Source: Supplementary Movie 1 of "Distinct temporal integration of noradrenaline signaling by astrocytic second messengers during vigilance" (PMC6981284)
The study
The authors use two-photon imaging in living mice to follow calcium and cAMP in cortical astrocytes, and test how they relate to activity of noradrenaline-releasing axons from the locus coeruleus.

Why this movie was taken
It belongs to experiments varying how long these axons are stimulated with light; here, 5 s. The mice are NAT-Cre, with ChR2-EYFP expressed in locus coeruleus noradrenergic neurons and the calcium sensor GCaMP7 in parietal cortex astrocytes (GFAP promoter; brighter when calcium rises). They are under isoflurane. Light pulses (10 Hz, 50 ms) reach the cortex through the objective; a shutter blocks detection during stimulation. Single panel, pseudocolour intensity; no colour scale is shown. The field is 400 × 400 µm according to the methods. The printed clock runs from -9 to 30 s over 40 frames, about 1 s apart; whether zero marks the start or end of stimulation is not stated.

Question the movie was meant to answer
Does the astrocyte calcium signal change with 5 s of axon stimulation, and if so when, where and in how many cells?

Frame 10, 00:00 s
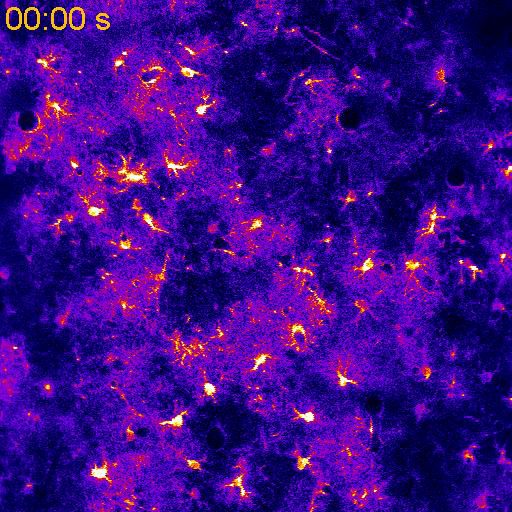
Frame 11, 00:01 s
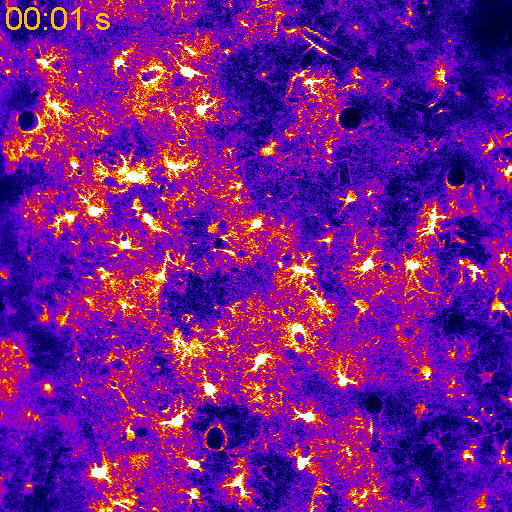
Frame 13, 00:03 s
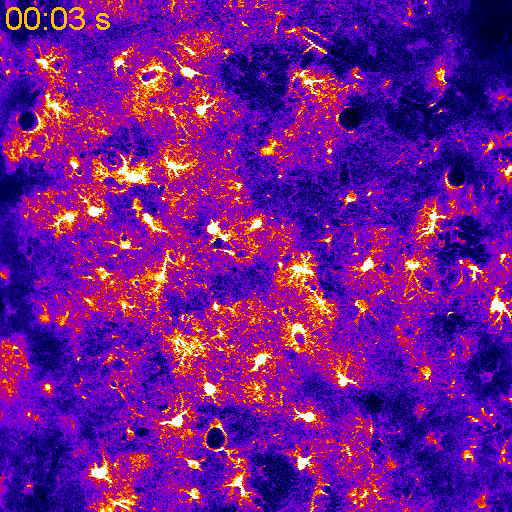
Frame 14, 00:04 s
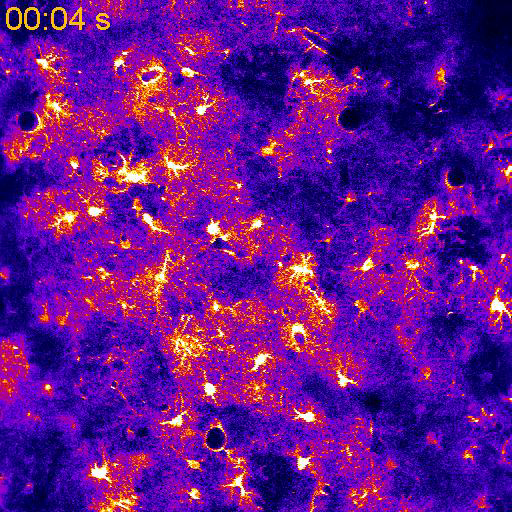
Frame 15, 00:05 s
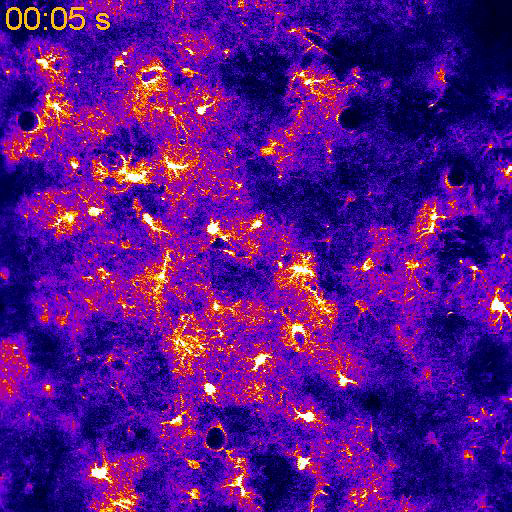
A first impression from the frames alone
Early-recovering territories may undershoot their resting brightness before returning to it. Seen: by about 8 to 12 s the right-hand side and the early-clearing lower-left tile look darker than before stimulation. Several small somata on the right that were distinct at rest are hard to find, and are visible again by about 15 to 20 s. The notes describe recovery to rest but no undershoot. Inference: calcium may fall below rest because pumps or store refilling overshoot. Alternatively, a slight focus shift or slow reversible fluorophore dimming may persist through the response. The probable axons return over a similar period, which favours a shared optical or pH cause and makes a control essential.

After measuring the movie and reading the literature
Fading astrocytes mostly reflect contrast and slow dimming
After brief stimulation of noradrenaline axons, none of 182 measured astrocyte spots in one movie dipped below rest at 8 to 12 s and then recovered; many on the right only looked faint against glowing surroundings, and later most of the field settled about 6% dimmer without recovering by 30 s.

The two controls that would settle the cause, light without ChR2 and a calcium-insensitive marker, are not among the movies. This report therefore establishes what the brightness does in one movie, not why.

Cortical astrocytes brightened roughly fourfold in display intensity after 5 s of noradrenergic axon stimulation. The first reader saw the right side and a lower-left territory turn darker than rest by 8 to 12 s, with small cell bodies vanishing and returning by 15 to 20 s, and proposed a calcium undershoot.

I converted the pseudocolour to intensity and compared regions with frames 1-8. At 8 to 12 s all 64 large tiles average at least 14.7% above rest, and the lower-left tile is 11 to 49% above. None of 182 soma-sized spots, including 44 on the right, dips and then rebounds; the same test finds 86% of artificial 10% dips but only 47% of 5% dips. So a large transient undershoot is excluded and a tiny one is not.

Why did cells seem to vanish? On the right the process haze clears later than the cell bodies. The soma-to-surround ratio falls to 0.91-0.95 and recovers to 0.95-0.99 within seconds, while the median raw soma signal stays at or above rest. I infer that lost contrast was read as lost light; the plain soma-minus-surround difference recovers less clearly.

Part of the observation survives. Of 60 early-clearing small patches chosen before the window, 12 are below rest at 8 to 12 s, 46 at 13 to 16 s and 58 at the end. They do not come back. The field follows: 204 of 224 tiles are dimmer at 26 to 30 s, by 5.6% on average. The lower-left tile falls further, partly because a spot in it was already flickering before stimulation.

The fractional dimming is unrelated to response size (r = 0.08). I infer an optical cause, such as photodimming or blood absorption, which is known to lower GFP brightness in two-photon imaging (PMC12119086). Against this, the loss is patchy, the darkest pixels lose nothing, and the paper's 1-s trace shows no drop. A real fall in resting calcium is not excluded. The size depends on the display black level.

The paper's Fig. 1j and 1l show return to rest; Fig. 3a,b plots mean GCaMP about 1-2% under baseline after other stimuli, slowly recovering, undiscussed in the text I read. Nothing secure is left as new.

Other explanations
A. Calcium undershoot at 8-12 s that recovers by 15-20 s: about 3%. Against: 0/182 somata, 0 small tiles, with working positive controls. A dip of 5% or less in single cells is not excluded.
Causes of the late dimming (none tested directly):
B. LED bleaching or reversible photodimming: about 40%.
C. Blood absorption: about 25%. One of four dark lumen-like areas looked larger at 3-15 s and was back by about 20 s, two little changed, one noisy; thresholding is confounded by the bright surround. The dimming outlasts it.
D. A real slow fall of resting calcium: about 20%. For: Fig. 3a,b mean GCaMP traces sit about 1-2% under 100 after stimulation and drift back while Pink Flamindo does not; loss is patchy. Against: no relation of fractional loss to response size.
E. Focus shift, ongoing local activity or display/compression effects: about 15%. Lateral shift <=0.05 px and similarity to baseline climbs to 0.956, not back to 0.975; a small z shift is not excluded.

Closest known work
Nearest: PMC6981284 (source, opened): Fig. 3a,b plots a small sub-baseline GCaMP tail with other stimuli and another excitation wavelength, with slow return; here there is no return within 30 s. Nothing secure is left as new.
PMC12119086 (opened, passages): GFP in two-photon cortex falls on visual stimuli and optogenetic light, from blood absorption; same kind of calcium-independent dimming; differs in neurons, awake mice, red light.
PMC11089000 (opened, passages): locus coeruleus stimulation under anaesthesia; responses depend on past activity; no undershoot in the passages found.
PMC8021869 (opened, passages): noradrenaline and store-operated entry in olfactory bulb astrocytes; a late plateau, opposite in sign.
PMC10089924 (not opened, abstract opening only): noradrenaline and cortical astrocyte calcium.

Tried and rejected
Tested and rejected: dip-and-rebound in tiles and somata at 8-12 s; lateral drift; the lower-left tile as a special undershooting territory (partly a spot active before stimulation); dependence of fractional dimming on response size (r=0.08). The first early-clearing set (31 tiles) was chosen in the same window it was read in, so it was replaced by 60 tiles chosen on f15-17. Vessel areas were too confounded to decide. Against my reading: 18 of 928 small tiles showed a >5% trough and >5% rebound, troughs mostly at frames 31-34, three at 27-28, none at 18-22; and 7/182 somata rebounded from f22-25. These are below the rate expected from noise (13% for the main soma window) but single cases are not excluded.

